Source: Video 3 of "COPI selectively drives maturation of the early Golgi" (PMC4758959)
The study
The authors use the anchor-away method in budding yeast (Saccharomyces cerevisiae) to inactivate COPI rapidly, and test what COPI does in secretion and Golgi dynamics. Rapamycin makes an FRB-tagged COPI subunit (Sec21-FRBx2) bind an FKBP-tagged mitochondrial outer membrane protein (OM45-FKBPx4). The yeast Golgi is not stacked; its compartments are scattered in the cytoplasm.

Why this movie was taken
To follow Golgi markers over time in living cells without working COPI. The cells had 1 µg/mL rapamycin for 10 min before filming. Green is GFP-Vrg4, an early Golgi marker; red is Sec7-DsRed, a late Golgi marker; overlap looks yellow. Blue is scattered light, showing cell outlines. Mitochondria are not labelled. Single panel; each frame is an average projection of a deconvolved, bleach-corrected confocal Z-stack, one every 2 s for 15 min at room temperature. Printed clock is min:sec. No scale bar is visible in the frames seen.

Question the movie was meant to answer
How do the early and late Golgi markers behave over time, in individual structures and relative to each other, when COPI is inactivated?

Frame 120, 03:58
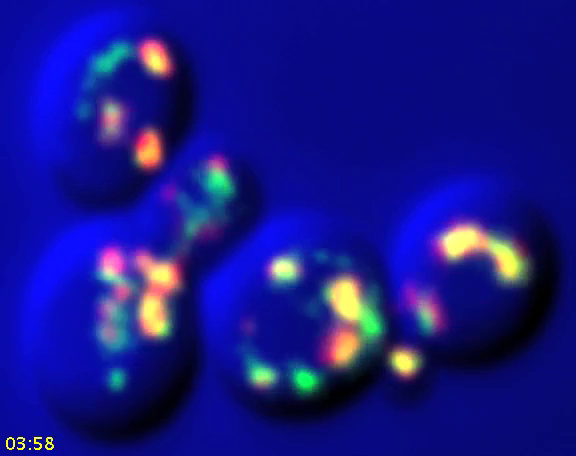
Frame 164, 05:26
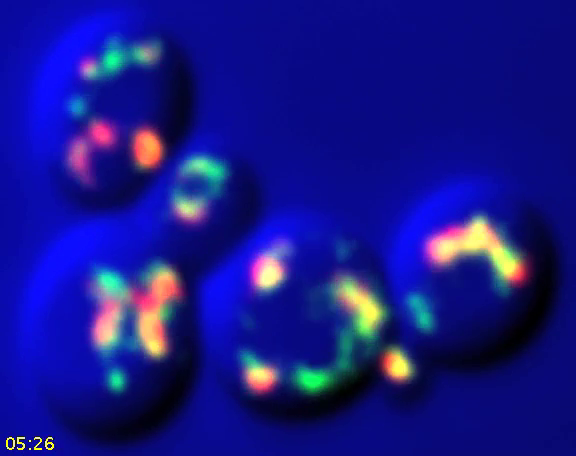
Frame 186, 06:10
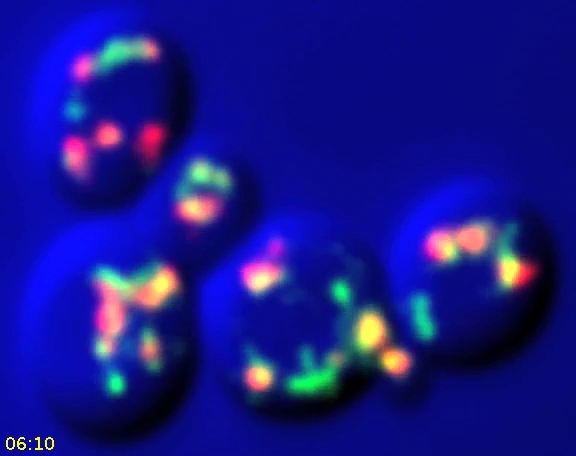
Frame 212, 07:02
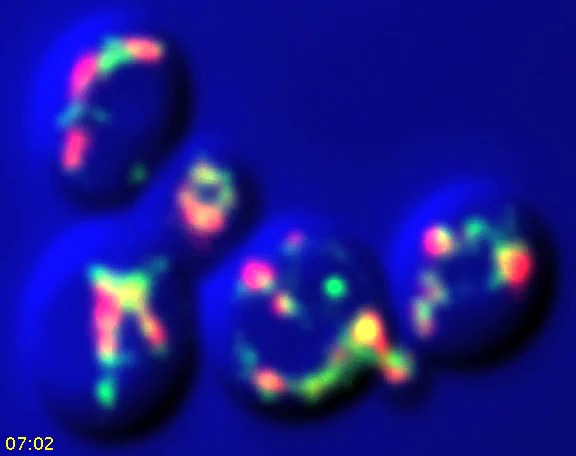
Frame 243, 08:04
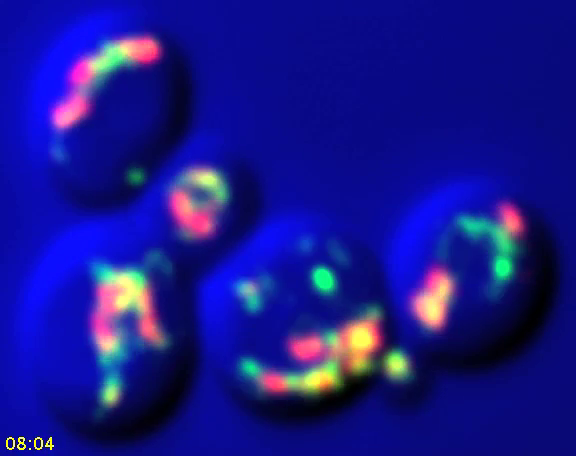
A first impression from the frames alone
A Vrg4 stalk survives two Sec7 rounds beside it, like a template that buds off late membrane. Seen: Sec7 rises on this membrane from about 03:38, forms a cortex-side zone, shrinks to a pure Sec7 body and is gone by 07:26, leaving a loose Vrg4 patch. From 08:38 a second Sec7 body forms on one end of the patch, while a dim Vrg4 stalk stays attached and nearly Sec7-free. That Sec7 body becomes almost pure, shrinks and is gone by about 13:16. The stalk is still there, without clear Sec7, at 14:58. Established: in normal maturation a whole cisterna converts and is consumed. Inference: without COPI, part of the membrane may convert and leave repeatedly while an early remnant persists, so the unit behaves like a renewing early compartment and not like one maturing cisterna. A separate early cisterna docked beside each late one would look the same.

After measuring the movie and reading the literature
Early Golgi remnant outlasts two late-marker rounds
In one yeast structure without working COPI, early Golgi marker stays while late marker builds up and disappears twice; the paper already reports this cycle, but in this structure the late marker also ends each round in a zone with little early marker.

In normal yeast a Golgi cisterna trades its early marker for a late one and then disappears. With COPI removed, does one structure keep an early "stalk" while late membrane forms and leaves beside it twice?

What could not be tested comes first: the movie is a Z-average, so whether the early and late zones share a membrane is unknown, and nothing here shows the mechanism.

In the one structure studied, both Sec7 rounds are real. Sec7 climbs, is gone by about 07:20, returns steadily from about 08:36 and is gone by about 13:14; Vrg4 never disappears. In round 2 Vrg4 near the Sec7 body falls from 73 to 7 while the stalk rises from 53 to about 71, and the gap widens before the body is lost.

The stalk, however, did not survive both rounds. During round 1 only 0-3% of Vrg4 lay outside Sec7; the remnant appeared at the edge of that hybrid body at its end. An earlier stalk, beside a Sec7 body at 01:36-03:24, converted wholesale. Patch Vrg4 also rose by about half between rounds, which allows delivery from elsewhere. A fixed template is unlikely.

What does recur is a late body poor in Vrg4 just before loss: 3 of 3 rounds here. It is not general. The paper's two Sec7 structures reach it in 0 of 3 round ends; the left Kex2 structure in Video 9 does so in 2 of 2 departures and the right one does not. In Video 8, with COPI working, 0 of 2 cisternae leave a remnant, but that panel was hand-edited.

The core behaviour is the paper's main result, plotted for another structure of this movie. Its model turns the whole structure yellow and green again. The tomogram in Fig. 8B shows irregular pieces beside mitochondria, all modelled as hybrid, and does not settle continuity. Fig. 7 shows the markers overlapping only when COPI is anchored. Zones are known too: Ishii and colleagues saw them stay fixed after COPI depletion, without cycles, and Kurokawa and colleagues in apparently continuous membrane.

I read this as another example of the reported cycling, with visible zoning in one structure. Neighbouring cisternae held on one mitochondrion explain it almost as well; stalk and body move together only weakly, and in x no better than a separate object. Raw stacks, bleaching of the body's Vrg4 and tomography would settle it.

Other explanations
1. Separate early and late cisternae held together, e.g. on one mitochondrion, the late one vanishing normally. FOR: valley of 2 and 38 px at the end; the paper says tethering probably reduces mobility; in Fig. 8B yellow membranes lie against mitochondria as several pieces; weak co-movement. AGAINST: 0-3% Vrg4 outside Sec7 in round 1; the round 2 body starts on the patch. About 0.4. Test: raw stacks; not available.
2. New Vrg4 membrane arrives between rounds. FOR: about 50% rise at 227-251; a small Vrg4 object fades nearby at 235-250, with a faint link at 241; the authors suspect exchange. AGAINST: the patch is already there. About 0.4 as a contributor, so these figures overlap.
3. Fixed template that buds off late membrane. FOR: round 2. AGAINST: no stalk in round 1, and the earlier stalk converted. About 0.07. Test: photoconvertible Vrg4; not run.
4. Residual COPI removes Vrg4 from the body. FOR: body loses about 66 units, stalk gains about 20, so most leaves; Vrg4 falls to 0.36-0.39 of peak. AGAINST: the strain and treatment block COPI in the paper; COPI was not imaged in this cell. About 0.25, untested.
5. Imaging artefact. Cycles are far above noise; below 0.05. Projection could fake contact.

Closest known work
PMC4758959 (source, opened): nearest. Same movie; persistent Vrg4 with Sec7 cycles. Differs: whole-structure sums, no zones. 
PMC5047698 (Ishii et al. 2016, opened): after COPI depletion early and later domains stay segregated within a cisterna in a fixed fashion. Differs: other markers; they saw no repeated loss and gain.
PMC6504898 (Kurokawa et al. 2019, opened): early and late zones in maturing cisternae, in apparently continuous membrane by live CLEM. Differs: no cycling over a persistent remnant in the passages read.
PMC12458367 (2025 preprint, opened): partial COPI loss lengthens Vrg4 residence 94 to 140 s, Kex2 not altered. Differs: no zones or repeated rounds in the passages read.
Left as new: one structure in which known zoning and known cycling occur together, with a Vrg4-poor late body in 3 of 3 rounds.

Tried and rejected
The fixed-stalk template: against it, no stalk in round 1 and conversion of the earlier stalk. Movement correlation as a test of linkage: came out weak and direction-dependent. Vrg4-poor late body as a general COPI-off feature: failed in 0 of 3 published Sec7 round ends (the script listed each Structure 1 ending twice, counted once). A moving-component tracker merged with other objects at some frames, so timing came from the kymograph and fixed boxes. Box totals near frame 253 include a passing object. Counting Sec7 bodies touching Sec7-free Vrg4 (4-6 per frame) mixes zones with chance contact in a projection. A visitor carrying both markers at 205-235 as source of the patch: it moved away, and the lobes were already on the body.

